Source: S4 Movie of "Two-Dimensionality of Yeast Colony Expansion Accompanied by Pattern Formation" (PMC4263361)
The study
The authors grow colonies of the budding yeast Saccharomyces cerevisiae (haploid, Σ1278b background) on agar plates with different agar and sugar concentrations, and compare cells with a functional FLO11 gene, which encodes a surface adhesin, with cells lacking it. They measure colony size, outline and surface appearance.

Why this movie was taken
It is the bright-field half of a pair that follows the early growth of one FLO11 colony on YPD medium with 0.6% agar and 1.0% glucose. The companion movie shows the FITC channel, where SYTOX Green (5 µM) marks dead cells; the text implies it is the same colony, although its caption cites a different movie number. Here there is a single grey panel with black side borders and no fluorescence, so dead cells are not marked. The companion is described as covering the first 72 h. No clock, frame interval or scale bar is seen in the first and last frames, and the paper text does not say whether illumination or exposure was constant.

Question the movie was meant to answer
How does the appearance of the growing colony change over time, and where in the field?

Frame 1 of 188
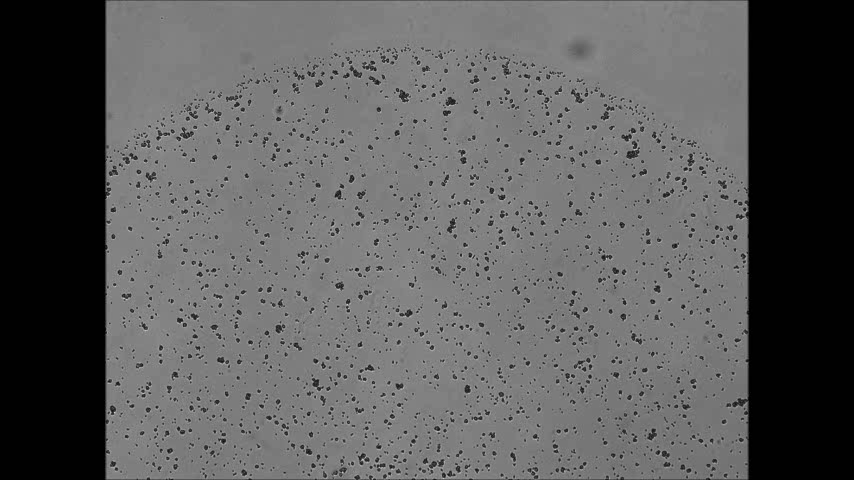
A drop of haploid Σ1278b yeast has settled on soft agar as a sparse founder population, not yet a colony: separate cells and small clumps lie inside a curved boundary, with bare agar between them. The boundary is probably the footprint of the drop. The fine particles lining its rim were perhaps carried outward as the liquid dried or soaked in; whether they are single cells, smaller buds or debris cannot be resolved here.

Each yeast cell grows by budding, taking up glucose that diffuses through the agar. Since these cells are not motile, the population can spread only as growth and division push cells outward, or as water drawn from the gel carries them. Flo11 is a cell-wall adhesin that helps cells stick to each other and to surfaces. The clumps could reflect that adhesion, mother and daughter cells that stayed attached, early divisions on the plate, or chance settling.

The experiment asks how such founders fill in, pile up and expand on wet, 0.6% agar, and whether rim and interior come to differ. Contrast comes only from cells scattering or absorbing light, so later darkening would suggest thicker cell layers, while living and dead cells cannot be told apart.

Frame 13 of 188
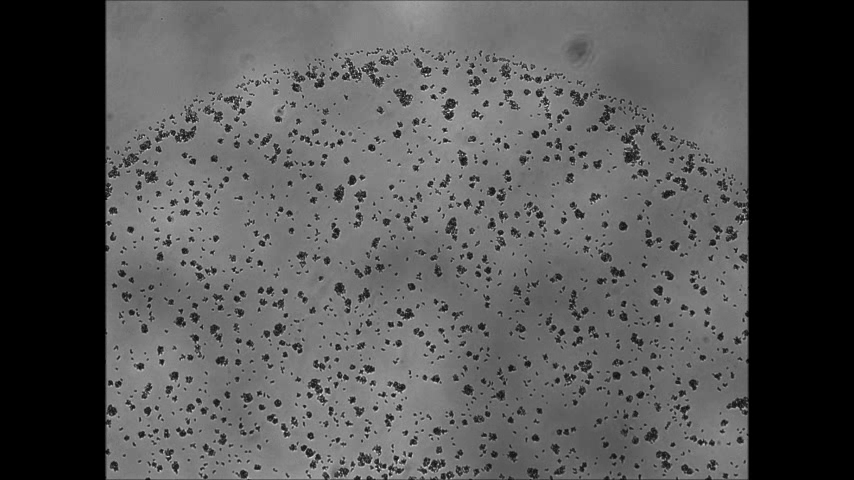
The founders have begun to proliferate where they landed. Individual clumps keep their positions but broaden into knobbly microcolonies with roughly twice their starting footprint, and most of the lasting small specks enlarge by a similar factor, as expected if cells are budding and daughters stay beside their mothers. This includes the rim, so many of the unresolved particles there now look like living cells rather than debris. About a third of the finest interior specks, however, were lost from view within a single step, too fast for growth, so those may have been debris or image grain. The larger dark dots at the start were probably already small clusters.

Growth is filling the footprint from many separate centres: some neighbouring clumps near the rim are starting to touch, while the outer boundary has barely moved. Pressure from division is therefore still being relieved locally, into bare agar. Little drift suggests that water flow is not carrying cells far. Flo11 may help daughters stay attached, but incomplete separation after budding would look the same. The cloudy background also extends over empty agar, possibly from condensation, and should not be read as cell mass.

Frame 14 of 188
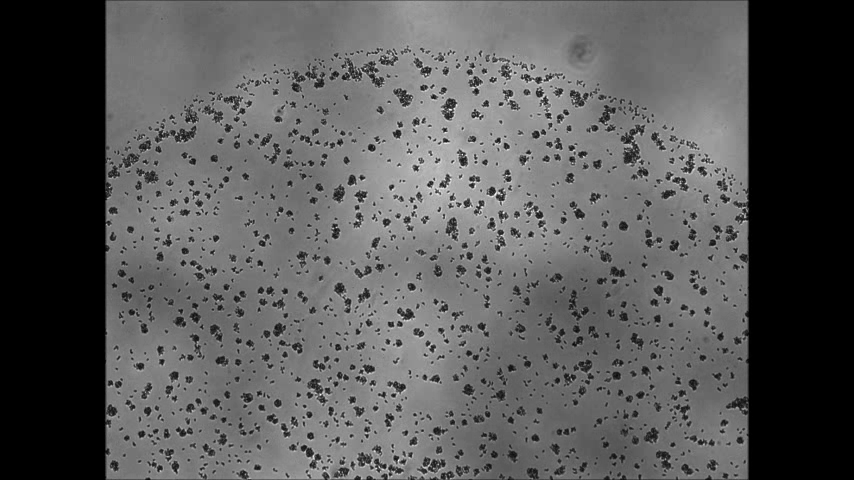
The colony did not visibly advance over this single step. The same microcolonies sit in the same places with nearly the same knobbly outlines, the gaps between them remain open, and the rim has not moved. Budding is probably continuing, but one frame adds too few daughters to resolve. If the 188 frames span about 72 h, as the companion movie does, each step is roughly 23 minutes, well short of the 1.5 to 2 hours that budding yeast typically needs to double on rich glucose medium.

The stillness of even the smallest free cells supports the earlier view that water in this soft gel is not carrying the population along. The brighter patch behind the cells inside the rim is a shift in the cloudy background, which changes without any matching change in the cells, so it says nothing about thinning or death.

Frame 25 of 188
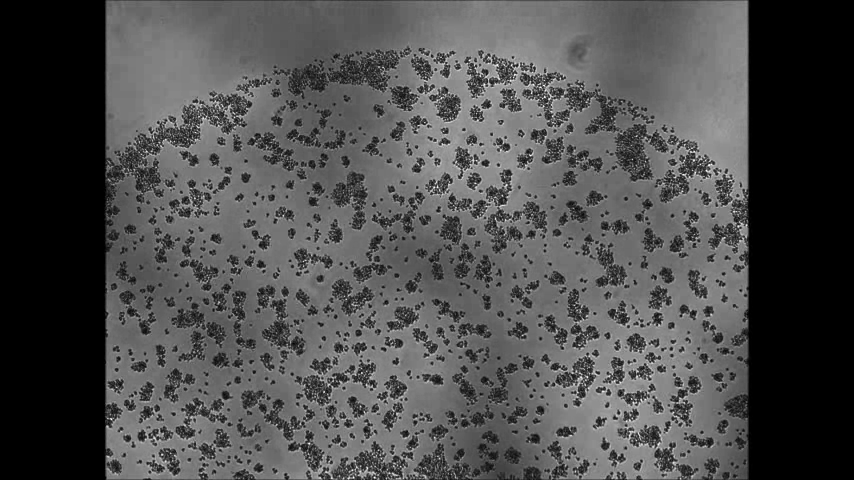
The microcolonies are now merging. Repeated budding has widened most clumps until neighbours meet and fuse into irregular patches, with more area added late in the interval, as expected when each daughter also divides. The covered area roughly doubles. At about 23 minutes per frame, if the 72 h estimate holds, that took over four hours, slower than budding yeast typically doubles on rich medium; cells may be dividing slowly, overlap may hide some daughters, or the frame interval may be shorter than estimated.

Fusion is most advanced along the rim, where stretches have become a nearly continuous band. Founders covered about twice as much of the agar just behind the edge as in the interior, enough to explain this without better nutrition there. The outer boundary has still scarcely moved, since cells are mostly filling gaps inside the footprint.

Many patches now look granular rather than solidly dark, so cells are probably spreading sideways in thin layers more than piling up, although a focus shift could contribute. Growth is uneven: some specks between the patches have barely enlarged, and may be slow, arrested or dead cells, or debris.

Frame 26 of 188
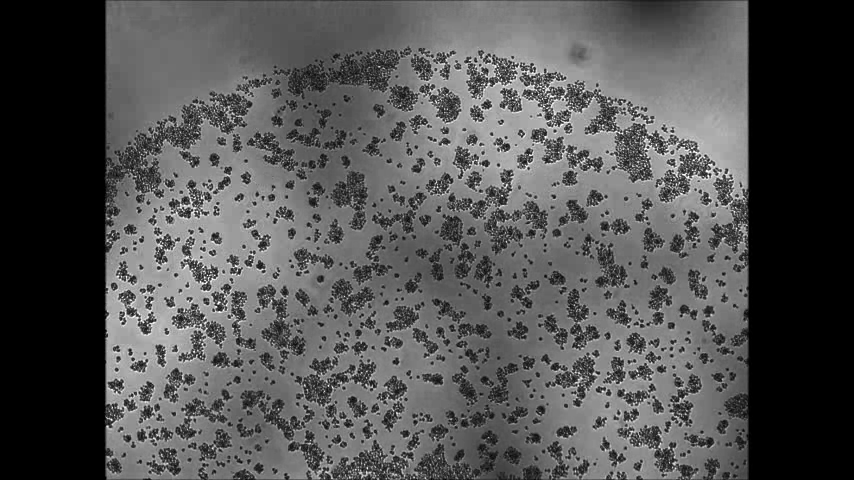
The colony took no clearly resolvable step here. The microcolonies keep their positions and almost the same lobed outlines, the lanes of bare agar between them stay open, and the rim holds its place. At the estimated 23 minutes per frame, cells are probably partway through a budding cycle, and any few added daughters at clump edges are too small to separate from frame-to-frame variation. Isolated specks that stay single over so short a step cannot yet be called arrested or dead.

The largest difference, brighter agar among the clumps on one flank, lies in the cloudy background and comes without any loss or movement of cells, so it does not mean thinning. The patches stay granular through that shift, with individual cells distinguishable at many margins. This fits the earlier reading of thin, sideways-spreading layers, while the darker cores of some clumps may be where cells have begun to overlap.

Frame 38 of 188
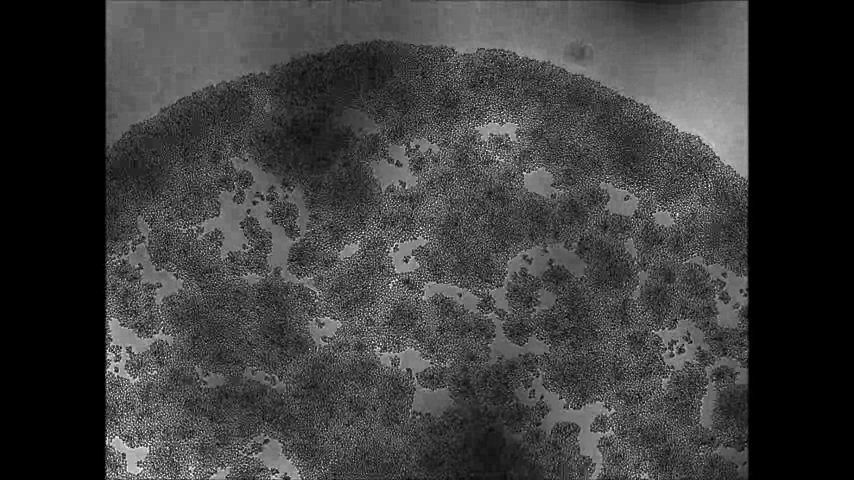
The microcolonies have fused into a nearly continuous sheet, turning isolated patches of cells in bare agar into isolated patches of agar within cells. The gaps closed at a fairly steady pace, roughly three percent of the interior per frame, until less than about a tenth was still bare. Unlike free exponential growth, this does not speed up much, perhaps because only cells beside a gap can move into it while those inside merged patches are hemmed in and begin to overlap. If each frame is about 23 minutes, this took some five hours.

The rim closed first into an unbroken band, then edged outward by a few cell widths with a smoother outline. With little free space behind it, division probably now pushes cells outward as well as into the gaps. Individual cells remain resolvable around many gaps, while mottled darker cores suggest overlap. The two darkest blotches need caution: their shading appeared abruptly, both in the same step, and also covered bare agar.

Some small clumps remain in the gaps. Most former specks had enlarged before the gaps narrowed, but others were simply engulfed, so whether those were dividing, resting or dead is unknown. Smooth, rounded gap margins could reflect a liquid film holding cells together, though crowding or Flo11 adhesion may contribute.

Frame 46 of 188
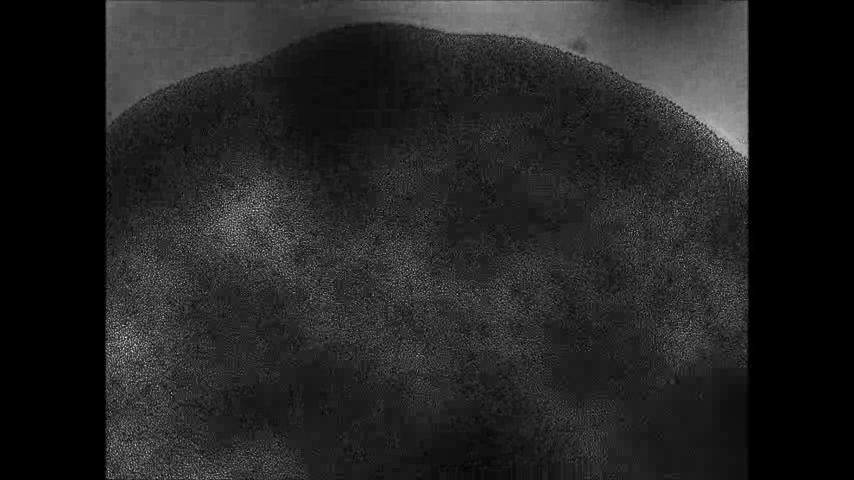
The colony has closed into a continuous sheet and is now thickening. Division throughout the surrounding sheet probably pushed cells inward from all sides: small gaps vanished first, and the largest, behind the rim on one flank, sealed last. The small clumps within the gaps were engulfed. At the estimated 23 minutes per frame this took about three hours.

With lateral space gone, new cells must stack or move outward, and both seem to be happening. The colony interior loses about half its brightness and single cells blur, while the agar outside dims by only about a sixth, so more overlapping cells are likely. The late-sealing gap remains a pale patch with resolvable cells, as expected if it is still thin; the companion dead-cell channel is also weakest there, which bright-field shading cannot explain.

The rim has advanced faster than before, becoming smoother and gently lobed. One lobe bulges beside the darkest blotch, but that blotch darkened by half in a single step, shades the agar just outside, and has no matching excess in the companion's signal, so it is probably optical rather than a crowded zone. Whether Flo11 shapes the lobes cannot be judged here.

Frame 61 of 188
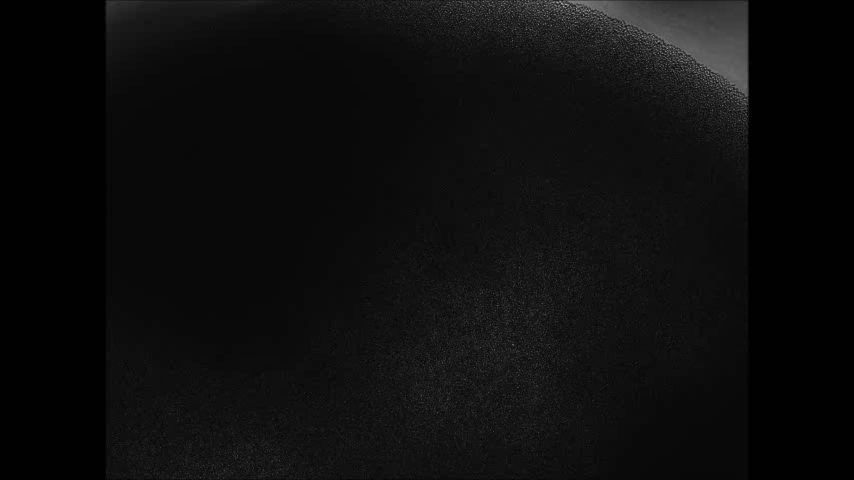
The colony is expanding and thickening together. Budding continues in the closed sheet, so new cells probably stack upward while others push the margin onto fresh agar. The rim advances steadily, by roughly ten cell widths in an estimated 5 to 6 hours. It overruns a small speck ahead of it and smooths out the lobe as it leaves the field.

The visible margin has become a wider band of resolvable cells grading into a dark interior, as expected for a thin, spreading edge around a deeper centre. Edge cells have free space and fresh glucose, but whether they divide faster is not shown.

The late-sealing patch dims at the same pace as the sheet around it and stays about twice as bright as one neighbouring region while it can be followed, so it is probably deepening with the rest but not yet catching up. Its blackout a third of the way through the interval comes from a sudden shadow that also covers bare agar, possibly condensation, and does not indicate mass or death. In the same step the opposite side of the interior abruptly brightens; cells cannot thin that fast, so the pale area left there is also largely optical and is not the late-sealing patch.

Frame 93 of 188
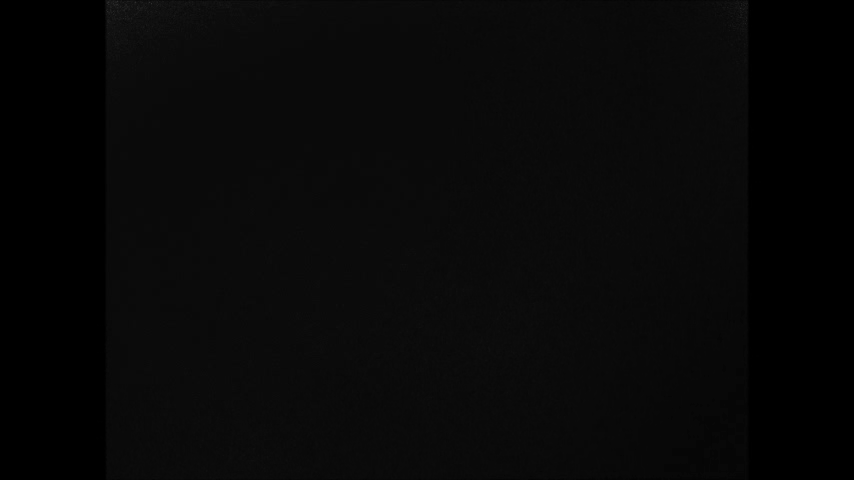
The colony has spread past the field and deepened until little light passes through it. Cell division probably continues to push the margin over fresh agar, since the rim advances at a steady pace of about one cell width per frame, with no sign of slowing before the last bare corner is covered. The edge stays a band of resolvable cells grading into darkness, so its thin, spreading front probably travels outward while the cells behind it stack up.

The late-sealing patch lies hidden under the shadow for almost the whole interval. When the shadow lifts, in one step at the end, the patch is no brighter than its surroundings, as expected if new layers have evened out the depth meanwhile; in the companion dead-cell channel its signal also catches up with its neighbours, though that signal is levelling off everywhere. The pale area that fades gradually on the other side of the interior is a different region. The remaining agar dims too, so shading contributes.

At about 23 minutes per frame this took some 12 hours. Local glucose may be falling and growth slowing, but neither can be read from the dark interior, nor can death. Faint grain returning at one corner comes with the lifting shadow rather than thinning.

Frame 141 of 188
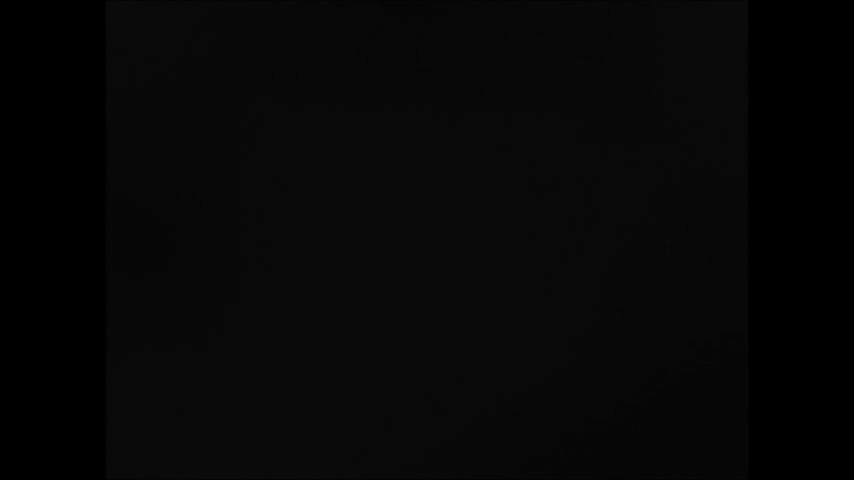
The colony now blocks nearly all the light across the field, so its growth can no longer be followed here. The clear cell-scale grain at the corners overrun most recently fades within the first eight to sixteen frames, an estimated 3 to 6 hours. This fits cells stacking behind the passing front until the younger outer zone is about as opaque as the older interior, although a dimmer background would look the same.

A much fainter, changing grain then persists over the whole field and disappears in a single step about halfway through the interval, an image-level cutoff rather than a change in the cells. Only broad differences in darkness remain. They shift without a moving margin and are close to the image's noise floor, so they should not be read as ridges, thinning or death.

About 18 hours pass at 23 minutes per frame. In other yeast monolayers, cells far from the glucose source divide little and switch to respiratory metabolism while those near it keep growing (PMC6624017). Something similar is plausible for buried cells here, but the darkness reports neither growth rate nor viability; cell death would need the SYTOX Green companion.

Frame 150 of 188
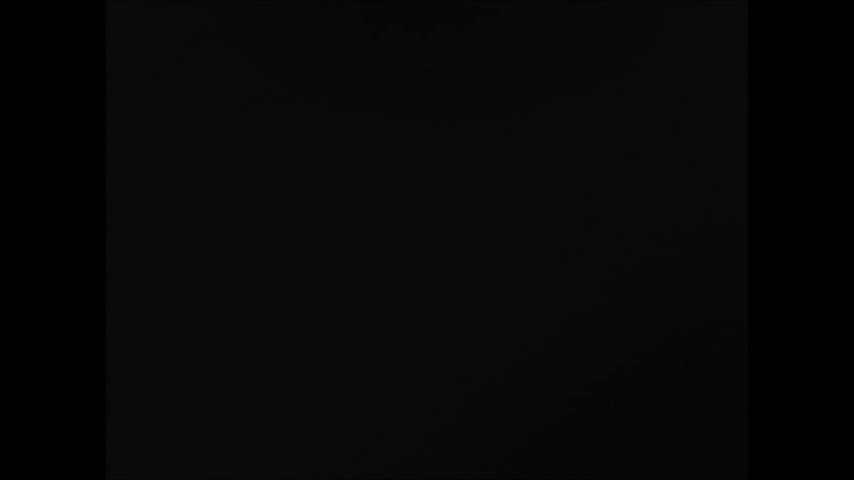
The colony shows no visible change over these nine frames, about 3.5 hours at the estimated 23 minutes per frame. It stays opaque across the field, with no margin, gap or cell texture reappearing. If illumination held, the cell layers have not opened or thinned enough to let light through again. Further stacking could continue unseen, because added cells barely alter a signal already this close to black.

The one distinct difference, a slightly darker patch on one flank, keeps nearly the same place and then disappears within a single step. Budding, cell death or slow settling of the mass would hardly erase it in one step, far less than a normal doubling time, so this is more likely an image-level change at the noise floor than a biological one. Whether the buried cells are dividing, resting or dying remains open.

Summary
Separate yeast founders became one colony by budding in place, merging, stacking and spreading. Times assume 188 frames span about 72 h (23 minutes each), as the movie has no clock. From frame 1 to 25 (0-9 h), non-motile founders grew into knobbly microcolonies while the drop's boundary barely moved, so division mainly filled bare agar. Covered area doubled about every 12 frames, or 4-5 h on this estimate, slow for rich medium, so growth was slow, overlap hid some of it, or the interval is shorter. Neighbours fused, first along the densely seeded rim, and by frame 38 (14 h) they formed a sheet with holes. The last hole sealed by frame 46 (17 h).

With little free space left inside, new cells probably piled up and pushed the margin outward. The rim advanced steadily as a thin band of resolvable cells ahead of a darkening interior and passed out of view by frame 93 (35 h). Clear cell texture faded a few hours later, and the field stayed opaque to the last frame. Later division, rest or death cannot be seen. Flo11's contribution cannot be isolated without a FLO11-lacking colony.

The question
The movie answers this partly: clearly for early growth, poorly afterward. Frames 1, 25 and 38 show scattered cells becoming granular patches and then a nearly continuous sheet, with the rim closing before the interior. Frames 46 and 61 show the holes sealed, the interior darkening and the thin margin moving onto fresh agar. By frame 93 almost the whole field is opaque, with clear grain only at the last-covered corners; frame 150 shows no readable structure. Thickening probably explains most gradual darkening, and the companion movie of the same field, brighter where this one is darker, supports it. Abrupt shadows, and one abrupt brightening, are optical. Late surface pattern, thickness and cell death remain unanswered here, as does the margin once outside the field.

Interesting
1. Founders covered about twice as much agar just behind the rim as inside, and the rim fused first. Drying or absorption of the drop may have carried cells outward and given the edge a head start. The pattern is clear, the cause moderately likely. Vary drop drying and initial density, then compare fusion times.

2. The boundary hardly moved until the rim closed, then advanced faster. Loss of free space may redirect division pressure outward, but growth leaving lag, or water drawn from the gel, could contribute. Moderate confidence. Track rim speed at different seeding densities and agar concentrations, alongside cells lacking FLO11.

3. The last hole to seal stayed about twice as bright as a neighbouring region for some two hours, until a shadow hid it, and matched its surroundings when the shadow lifted some 15 hours later. Sparse seeding may leave a temporary thin zone, so the young colony keeps a memory of founder placement. Moderate confidence: the catching-up is hidden here, but the companion's signal is weak at the same place and later evens out. Pattern founders with deliberate gaps and measure height by confocal imaging of fluorescent cells, adding a dead-cell stain to check whether thin and thick zones differ in viability.

